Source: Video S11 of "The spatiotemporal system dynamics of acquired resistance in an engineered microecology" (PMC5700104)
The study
The authors engineer two non-motile E. coli strains, a killer that constantly secretes the diffusible signal AHL and a prey carrying a circuit designed to make lysis protein E when AHL binds LuxR, and film their growth together on agar plates. Arabinose and IPTG induce LuxR in the prey.

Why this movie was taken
Prey colonies picked from an earlier killer plate were scored in an AHL streak assay, and some were then tested against the killer again. By its place in the text (Videos S9-S11), this plate carries a prey isolate scored as AHL-sensitive; which of two isolates, and whether arabinose and IPTG are present, is not stated for this file. Prey is spread over the rich LB plate and killer is dotted at the centre. A flatbed scanner at 37 °C takes one image per hour; the printed clock runs from 0 to 100 hr. No fluorescence is shown. In some of the paper's videos a red overlay marks the local rate of brightness change; the red tint here may be this. Standard plates are 8.5 cm across; no scale bar.

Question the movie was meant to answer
How does a prey isolate previously exposed to the killer grow across the plate over time when the killer is at the centre?

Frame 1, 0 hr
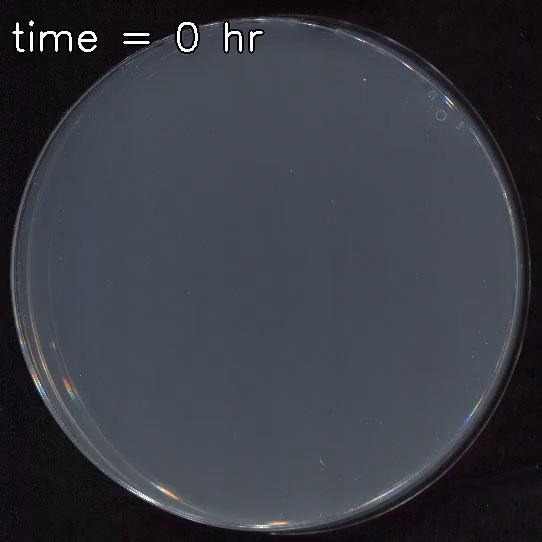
Two non-motile E. coli strains share this plate, and the only thing that travels between them is a molecule. Killer cells dotted at the centre constantly secrete AHL, which crosses membranes and diffuses through the agar. In prey cells spread over the surface, AHL binds LuxR, and the complex is designed to switch on lysis protein E. From other work, E from phage φX174 blocks MraY, an enzyme of cell-wall precursor synthesis, so growing cells burst as they try to divide. Killing should therefore depend on distance and timing: AHL probably needs many hours to spread a centimetre, while distant prey can multiply before it arrives. This prey descends from cells that already met a killer yet was scored AHL-sensitive. The test is whether it is still cleared near the centre, or grows there because its circuit is weakened, under-induced or lost in some cells.

At 0 hr neither population has built enough biomass to scatter light. The agar is nearly uniform, with no lawn and no killer spot at the centre; the few isolated specks are too sparse to be the spread prey and may be debris. The inoculated cells are presumably present, but too thinly spread to see, so the frame says nothing yet about AHL or lysis.

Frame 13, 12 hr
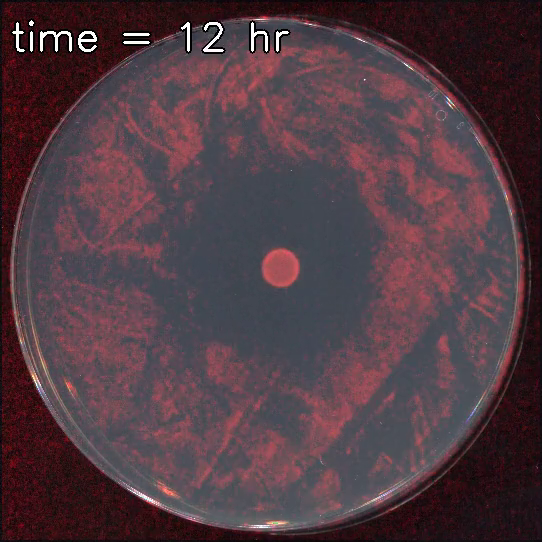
The killer population becomes visible first, and the prey then grows everywhere except around it. Killer cells, concentrated in one drop, form a visible spot by 6 hr, brighter at its rim, that is dense by 8 hr. Prey starts far sparser and needs more doublings, showing as patches by about 10 hr and a widespread, rapidly brightening lawn by 12 hr. Its swirls and straight streaks probably record uneven spreading of the inoculum.

Prey never becomes visible within roughly 1.5-2 cm of the plate centre (taking a standard dish). No lawn formed there and then collapsed, so AHL probably reached these cells while they were few, and LuxR-driven E lysed them as they grew. The near-circular gap around the killer fits a diffusing signal and suggests this isolate still responds. Lysis itself is not resolved, and local nutrient depletion could contribute, though less plausibly this early on rich LB. The rate overlay also speckles the background outside the dish, so faint speckle before 10 hr is not evidence of growth.

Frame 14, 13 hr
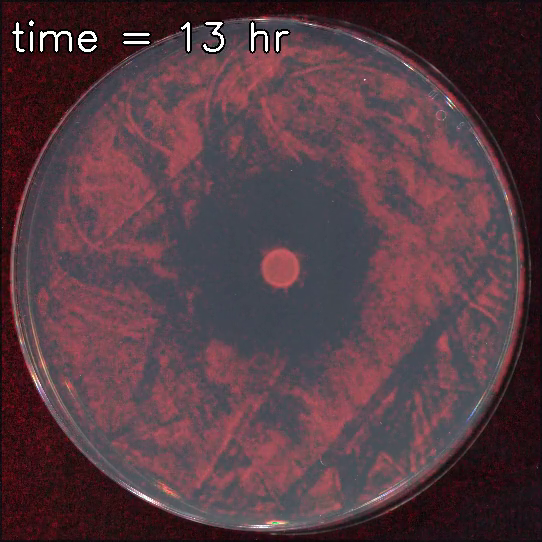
The prey outside the gap is still multiplying, and its thinly seeded areas are catching up. An hour allows perhaps two or three doublings on rich medium at 37 °C, enough to lift many sparse cells past the visible threshold together. Faint patches therefore thicken and merge across the plate at once, with no front advancing from one side, as expected of non-motile cells growing in place.

The gap stays empty around the killer, but its margin fills in slightly as faint prey patches there strengthen. The outermost part of the 12 hr gap was thus partly slow or sparse growth, and the stable exclusion zone is nearer 1.5 cm than 2 cm. At this margin, division probably still outpaces any E-driven lysis, because AHL is below the effective level or has only just arrived. No established lawn is visibly thinning, though some lysis could be hidden beneath net growth.

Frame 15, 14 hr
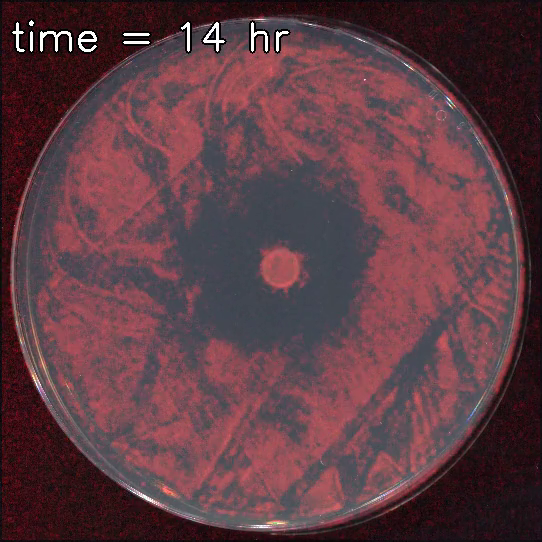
The prey away from the killer is still in net growth, now mostly filling gaps between existing patches. Sparse cells inside the lawn and along its thin lanes reach visible density, so the patches merge while the seeding pattern persists. Some long lanes stay bare far from the killer, probably because few cells landed there and non-motile neighbours cannot swim in. An empty area alone is therefore not proof of lysis; the case for AHL rests on the gap being roughly circular and centred on the killer.

That gap holds at about 1.5 cm, with only slight thickening along its ragged margin. Its interior stays clear and no lawn visibly retreats, which suggests that AHL-driven lysis, if it is the cause, still suppresses cells near the killer without yet clearing denser prey.

Small tufts around the killer spot become clearer. They are probably killer cells carried out of the drop, though surviving prey cannot be excluded without strain labels.

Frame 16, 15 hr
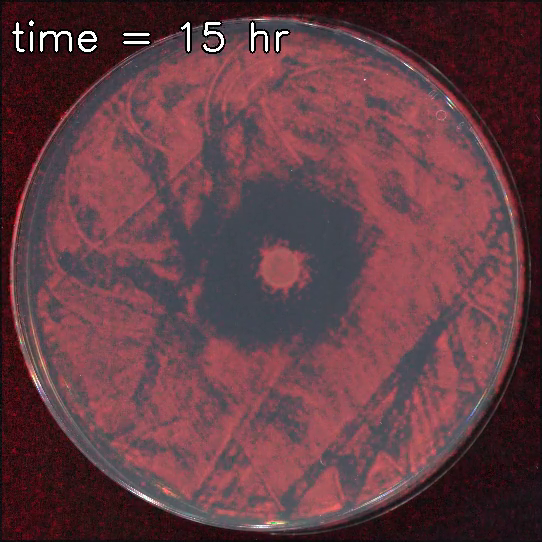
The most distinct growth this hour hugs the killer spot. The tufts that were patchy at 14 hr now form a ragged fringe around nearly its whole edge, reaching about 2 mm beyond it. AHL should be highest there, and resistant prey would more likely appear scattered through the gap, so these are probably killer cells displaced from the drop and growing on nutrients the missing prey has left unused. That strengthens the earlier guess, though strain identity remains unproven.

Prey farther out still shows net growth. Bead-like colonies emerge in the sparse lanes toward the dish edge and begin merging, consistent with separate founder cells dividing in place.

At the gap's margin, faint prey patches thicken and trim the clear zone to nearer 1.3-1.4 cm in places, so the 1.5 cm boundary was not yet settled. The interior between fringe and margin stays clear, consistent with continuing AHL-driven lysis. No established lawn retreats, so the effective AHL front has not visibly overtaken dense prey.

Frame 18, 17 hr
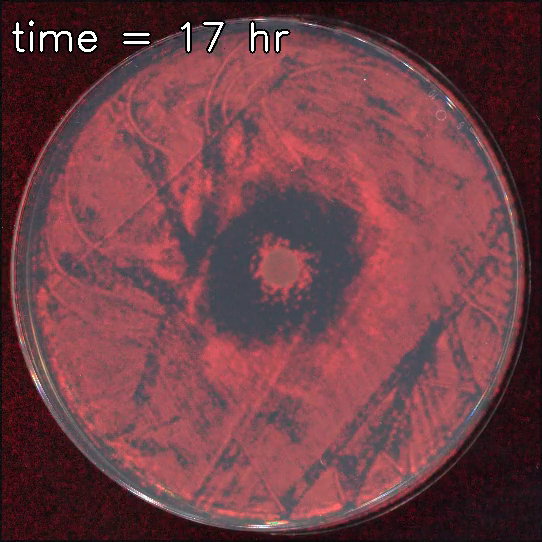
The prey bordering the gap is now among the fastest-growing on the plate. A ring of stronger rate tint develops around the clear zone by 17 hr, and the prey there is brightening faster than the outer lawn, so it reads as growth rather than clearing. These cells probably started late, and they sit beside agar whose nutrients the missing prey never used. Partial lysis by AHL may have delayed them, with less-responsive cells now taking over. The gap shrinks to roughly 1.2-1.4 cm from the centre, most clearly on its ragged sides, so the effective killing zone is still not expanding into dense prey.

The killer drop loses some of its tint, yet it goes on brightening at about the pace it has held since 12 hr. Its crowded cells are therefore still adding biomass, and nothing here dates the onset of stationary phase. Around it, the fringe resolves into separate spots up to about 3 mm beyond the drop. This fits displaced killer founders growing into colonies, but the detached spots leave surviving prey possible. A few very faint specks in the gap are too weak to call colonies.

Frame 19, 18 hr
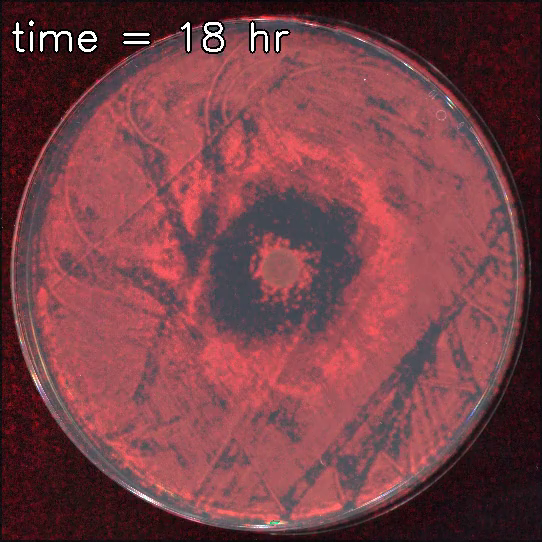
The prey lawn is growing everywhere, fastest in a broad ring about 1.5-2 cm from the centre. The outer lawn is brightening about as fast as at 17 hr, so its more even tint does not yet show crowded cells running short of nutrients. The ring brightens roughly a third faster. It matches the outer part of the 12 hr gap, so its prey probably started late beside little-used agar. Brightness is rising there, which excludes net clearing, though some lysis could be hidden beneath growth. Right at the gap's edge the gain is slower and patchier, perhaps because fewer cells survive nearer the AHL source.

Inside the gap, the specks too faint to call at 17 hr persist in the same places and strengthen, and several dozen can now be told from the bare agar. They are small colonies lying between fringe and margin, with those nearest the fringe generally ahead. Prey with a weak or lost lysis response would fit, as would stray killer cells. The gap shrinks only slightly, so most of its prey remains suppressed.

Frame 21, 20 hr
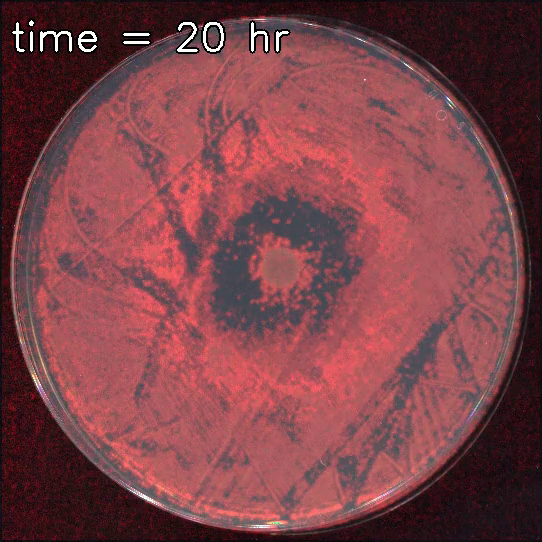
Colonies keep appearing inside the killing zone, and their order points to two sources. Spots within about 2-3 mm of the drop came up at 16-17 hr, those a little farther out at about 18 hr, and those around mid-gap only at 19-20 hr. From the other side, prey colonies also rise later the closer they lie to the killer, from about 15 hr at 1.6-2 cm to 18 hr at the margin. The outer trend is what falling AHL dose predicts. The inner trend is the reverse: prey delayed by AHL should be latest next to the drop. Killer cells scattered outward in decreasing number would fit better, although surviving prey helped by unused nutrients remains possible. In mid-gap the two could mix, and strain identity is unproven. The colonies are densest on one flank, where they nearly bridge the gap, while another part stays almost empty.

The margin creeps inward to about 1.1-1.3 cm on its ragged sides, with no retreat of established lawn. The fast-growing ring outside the gap weakens and breaks up without thinning, supporting late growth that is now slowing.

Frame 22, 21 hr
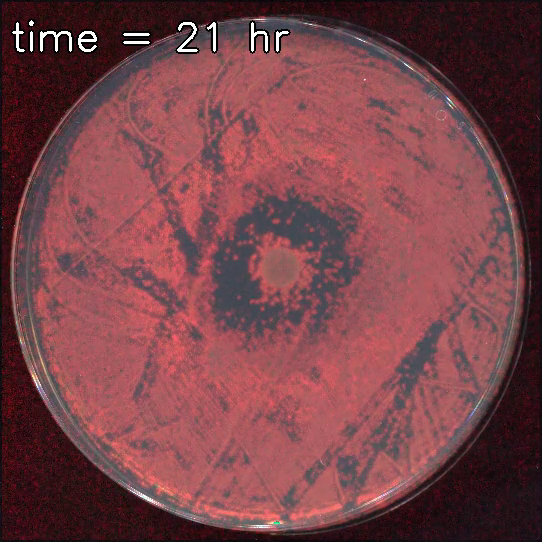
The prey lawn is slowing together across the plate while still gaining biomass. The outer lawn now brightens about a fifth more slowly than at 18 hr, and the ring outside the gap about half as fast, so the ring has largely faded into the surrounding level. No established lawn is lost. This fits late-starting prey now also running short of nutrients, as suggested at 20 hr.

The gap's margin almost stops creeping inward, holding at about 1.1-1.3 cm on its ragged sides. Some of its thin prey looks more mottled, but that is weakening of the rate overlay: the cells themselves are still brightening, almost as fast as at 18 hr. There is no sign of net lysis at the margin.

Inside the gap, the colonies stay put, become more distinct and gain a few faint neighbours. They keep growing close to the AHL source, consistent with prey whose lysis response is weak or lost, or with stray killers. The emptier flank is still nearly bare, so growth there remains patchy.

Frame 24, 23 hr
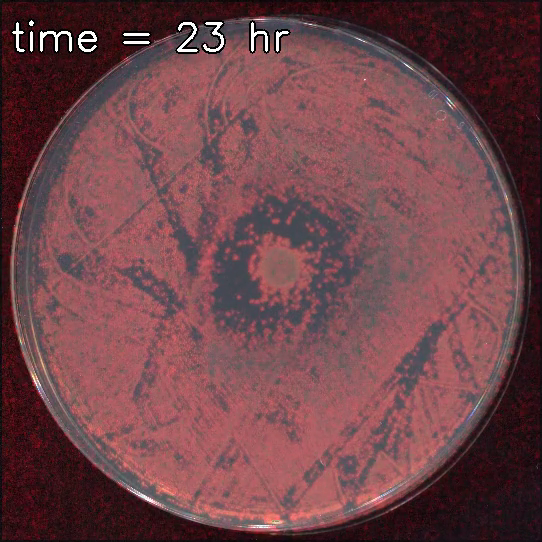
The prey just outside the gap is losing growth rate faster than the rest of the lawn. From 22 hr, and clearly by 23 hr, the rate tint fades in a broad, patchy crescent about 1.3-2 cm from the centre, around roughly half the gap. Prey there grew faster than the outer lawn at 17-18 hr but now gains only about two-thirds as much per hour. It is still brightening, as is the thin inner edge of the lawn, so growth has slowed without visible net lysis.

Nutrient shortage also slows the lawn plate-wide, and this ring may have used its own supply in its late burst. AHL reaching dense prey and letting E-driven lysis offset part of division would look the same, because the overlay shows only how much brightness changes. The opposite side slows less, so local lawn density or growth stage may matter too.

Inside the gap, colonies stay in place and sharpen. They are evidently not being cleared by AHL, whether they are unresponsive prey or stray killers.

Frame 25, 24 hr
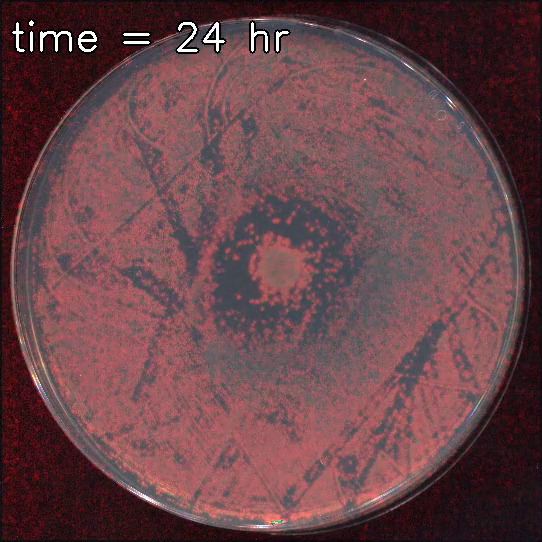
The prey beside the killer continues to slow, and the slow region reaches farther into the lawn. The weakened crescent deepens on one flank, extends to about 2.3 cm from the plate centre and curves farther around the gap. Prey in it now brightens at little more than half the rate of the outer lawn. Nothing is being lost: the lawn in the crescent and the thinner prey at the gap's edge both still gain brightness, so the blurring of the margin comes from fading tint and slow infilling rather than clearing.

Spread away from the killer would fit AHL reaching dense prey and E-driven lysis trimming its net growth. It would also fit exhaustion of nutrients, since this prey had just finished the plate's fastest growth. The rate also falls across the rest of the plate, so the pattern does not decide between them.

Colonies inside the gap and the fringe around the killer spot keep their tint and positions and go on growing. They evidently tolerate conditions near the AHL source, though their strain remains unproven.

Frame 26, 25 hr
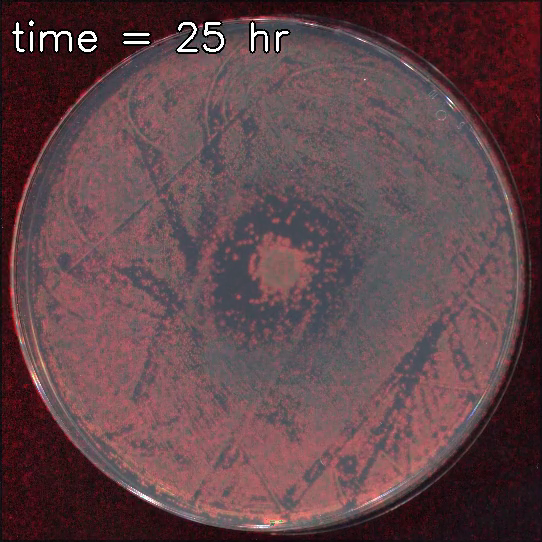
The prey is now slowing across most of the plate. The rate tint thins from the crescent to the rim on one flank, and in separate patches on the far side of the gap. The change looks sudden because the overlay appears to compare scans about five hours apart; the lawn's own brightening has been declining since about 18 hr and is now roughly a third of its peak in the outer plate. Slowing this broad and gradual is better explained by dense lawn entering stationary phase together than by a signal spreading from the killer, since AHL would probably need many hours to diffuse 2 cm. AHL may still add to the earlier, deeper slowing beside the gap. The overlay also shifts outside the dish near that rim, so some local fading could be artefact.

The greyed lawn remains in place and the clear zone does not widen, so mass lysis is not visible. The gap's colonies and the killer fringe keep their tint, probably because they still have less crowded agar around them and, whichever strain they are, AHL is not stopping them.

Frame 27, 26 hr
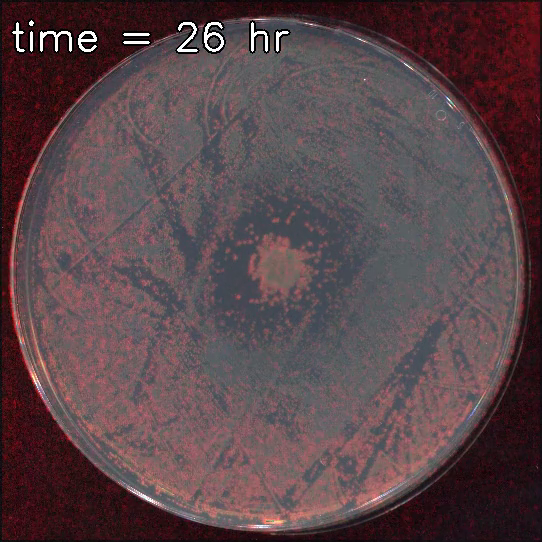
The prey lawn is moving further toward stationary phase, with cells beside unused agar among the last to slow. The rate tint thins over nearly the whole plate, again too broadly for an advancing AHL front. It lasts best in the sparse colonies and along the borders of the bare lanes, where fewer neighbours compete for nutrients, and toward one stretch of rim.

Prey at the killer gap also borders little-used agar, and it too is still growing slowly. The thin prey at the gap's edge brightens more than the dense crescent just outside it, although the change is now too small to tint strongly. The crescent remains the slowest prey on the plate. That order fits crowding and spent nutrients, and gives no clear sign that lysis is strongest where AHL should be highest; weak AHL-driven lysis or inhibition in the crescent could still contribute. Denser lawn stays in place, without mass clearing.

Colonies inside the gap and the killer fringe keep their tint and positions, so they still appear to be growing where AHL should be highest.

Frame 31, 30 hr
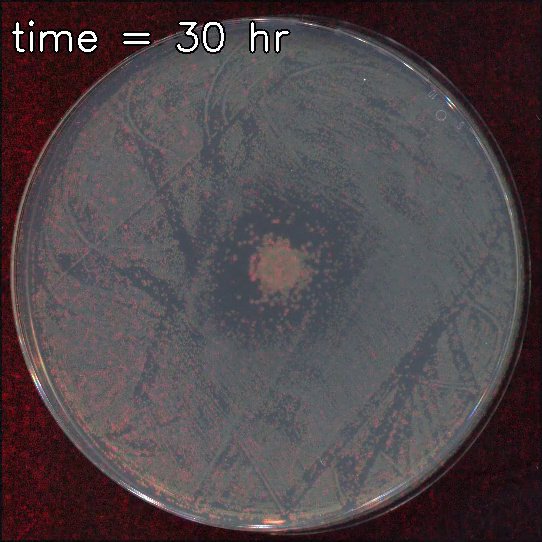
The prey lawn keeps adding biomass from 26 to 30 hr, but only at about a fifth of its peak rate. Tint in the last strongly tinted sector thins from a dense speckle to scattered points without a front crossing it from the killer side, which fits local nutrient exhaustion better than arriving AHL. Fading tint here means change too slow for the overlay to show well: the lawn still brightens slightly at every distance from the killer. Its texture and bare lanes stay in place, so cells are accumulating slowly rather than bursting in bulk.

Prey along many lane borders now fades too, so it does not outlast the gap-edge prey by much. The crescent outside the gap slowed earliest, which leaves room for some AHL effect, but the clear zone has not widened.

The killer spot, its fringe and the nearest gap colonies now hold the most consistent tint, while several outer gap colonies turn greyer. Growth probably continues longest near the killer, where missing prey left more nutrients and AHL does not stop these cells.

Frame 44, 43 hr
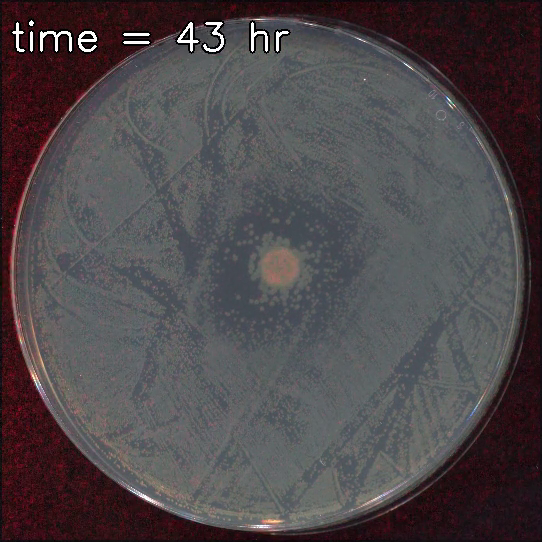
The prey lawn is close to stationary phase, and its boundary with the killer is almost fixed. From 30 to 43 hr it brightens at barely an eighth of its peak rate, with no loss at any distance from the killer. Scattered tint returns on one side at about 34-37 hr and then fades, but bare agar brightens with it, so this is partly scan fluctuation. The clear zone stays near 1.1-1.3 cm. From other work, E accumulating in stationary cells does not lyse them [PMC5029484], so dense prey may be insensitive even where AHL has reached it.

Colonies in the gap stay in place without clear newcomers and lose their tint, yet each still brightens, by roughly a fifth. They are not cleared despite long exposure beside the AHL source, which fits weakly responsive or circuit-loss prey, or stray killers.

The killer drop keeps the strongest tint and brightens three to four times faster than the lawn, while its fringe loses tint by about 38 hr but also goes on brightening slowly. The fringe's thinner layer can explain that split, so it says little about strain. The drop's change may reflect thickening, ageing or pigment as well as division.

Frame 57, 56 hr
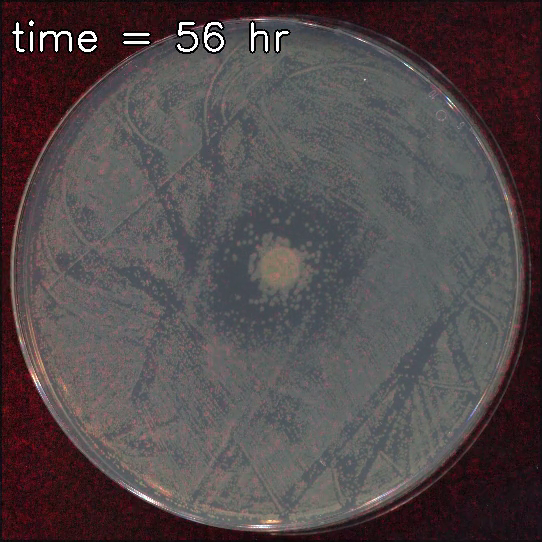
Both populations remain in place and brighten only slightly, as expected of nearly stationary cells on spent agar. From 43 to 56 hr the clear zone stays at about 1.1-1.3 cm, and its colonies and the bare lanes hold their positions. Prey next to the gap neither advances nor collapses, so any AHL that has diffused outward is not visibly lysing established lawn. On other killer plates of this study (Videos S4 and S9), a ring of dimming travels outward through the lawn at about 40-60 hr, probably the spreading AHL response; no such ring appears here. This lawn may respond weakly to AHL or be too starved to lyse, and lower AHL output by this killer would look the same.

The killer drop brightens abruptly at 44-45 hr, and its strong tint vanishes by about 49 hr, as expected if the overlay compares scans about five hours apart. The drop keeps the gain and still brightens slowly, without spreading, so its cells or their products are not lost. Faint tint later returns to the drop and to much of the lawn on one flank, peaking near 54 hr and weakening by 56 hr. Bare agar rises and falls with it, so this is overlay or scan fluctuation rather than regrowth.

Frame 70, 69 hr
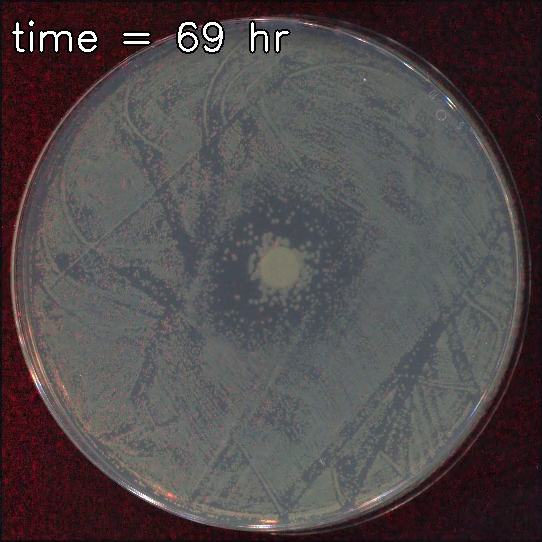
Neither strain gains ground between 56 and 69 hr, so the layout set during active growth is now effectively frozen. The clear zone stays at about 1.1-1.3 cm, no colonies appear or disappear, and the lawn beside it neither advances nor thins. The faint tint over the killer drop is gone by 58 hr and flickers weakly afterwards without any spread, which supports reading the 54 hr peak as fluctuation.

The cells are not completely static. The drop and the gap colonies brighten by several per cent to a tenth above the agar, and the lawn by less, while the dark surround stays level. Slow thickening, residual growth or ageing could each do this. The colonies do not widen appreciably although open agar surrounds them. Small nutrients diffuse through agar, so the lawn and killer have probably drained the gap too, and any unused supply there was temporary. The bare lanes far from the killer also stay unfilled. Continued emptiness near the killer therefore no longer shows that AHL is still killing: lysis probably shaped the gap early, while starvation and lack of motility now preserve it.

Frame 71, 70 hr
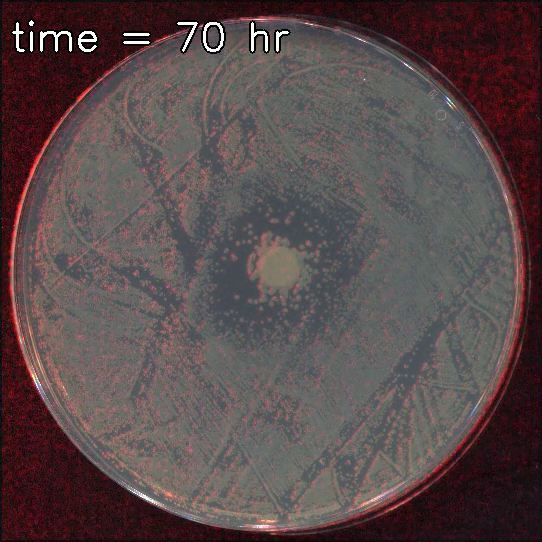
Neither strain visibly grows or lyses between 69 and 70 hr; both populations still look like starved, stationary-phase cells. The rate tint returns suddenly, but it outlines the borders of colonies, lanes and gap, and the plastic rim lights up as well. A small shift of the plate or scan would explain this, whereas a burst of division would not.

The prey lawn keeps its texture, the bare lanes stay unfilled, and the clear zone remains at about 1.1-1.3 cm with the same colonies inside it. Tint at the gap's margin and around the killer fringe is therefore not evidence that prey is advancing, or that AHL has begun lysing it. The unchanged boundary still fits a gap shaped by early killing and now preserved by starvation and lack of motility, though the frame cannot show whether AHL is still being secreted.

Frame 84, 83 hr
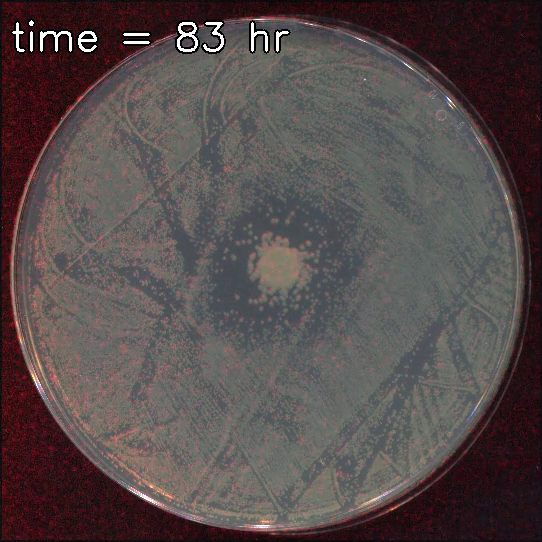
Neither strain claims new ground between 70 and 83 hr, so the cells still behave as a starved, nearly stationary community. Thirteen hours would allow many doublings if nutrients remained, yet the gap's colonies gain no clear width or neighbours, the bare lanes stay open and the prey margin holds at about 1.1-1.3 cm. The colonies do brighten by roughly a tenth above the agar around them, and the lawn and drop brighten a little too, more than the bare agar does. This could be slow thickening, residual growth, ageing or drying of the cell layers. The lawn beside the killer keeps its texture and does not dim, so any AHL still present is not causing visible mass lysis. Balanced low-level division and death could continue unseen.

The sudden tint of 70 hr dies away by about 74 hr and leaves the colonies in place, which supports the shift reading over a burst of growth. A weaker tint returns at 81-83 hr over the lawn, killer drop and fringe, but it also touches the rim and moulded plastic marks. It is therefore probably another scan fluctuation rather than renewed growth by either strain.

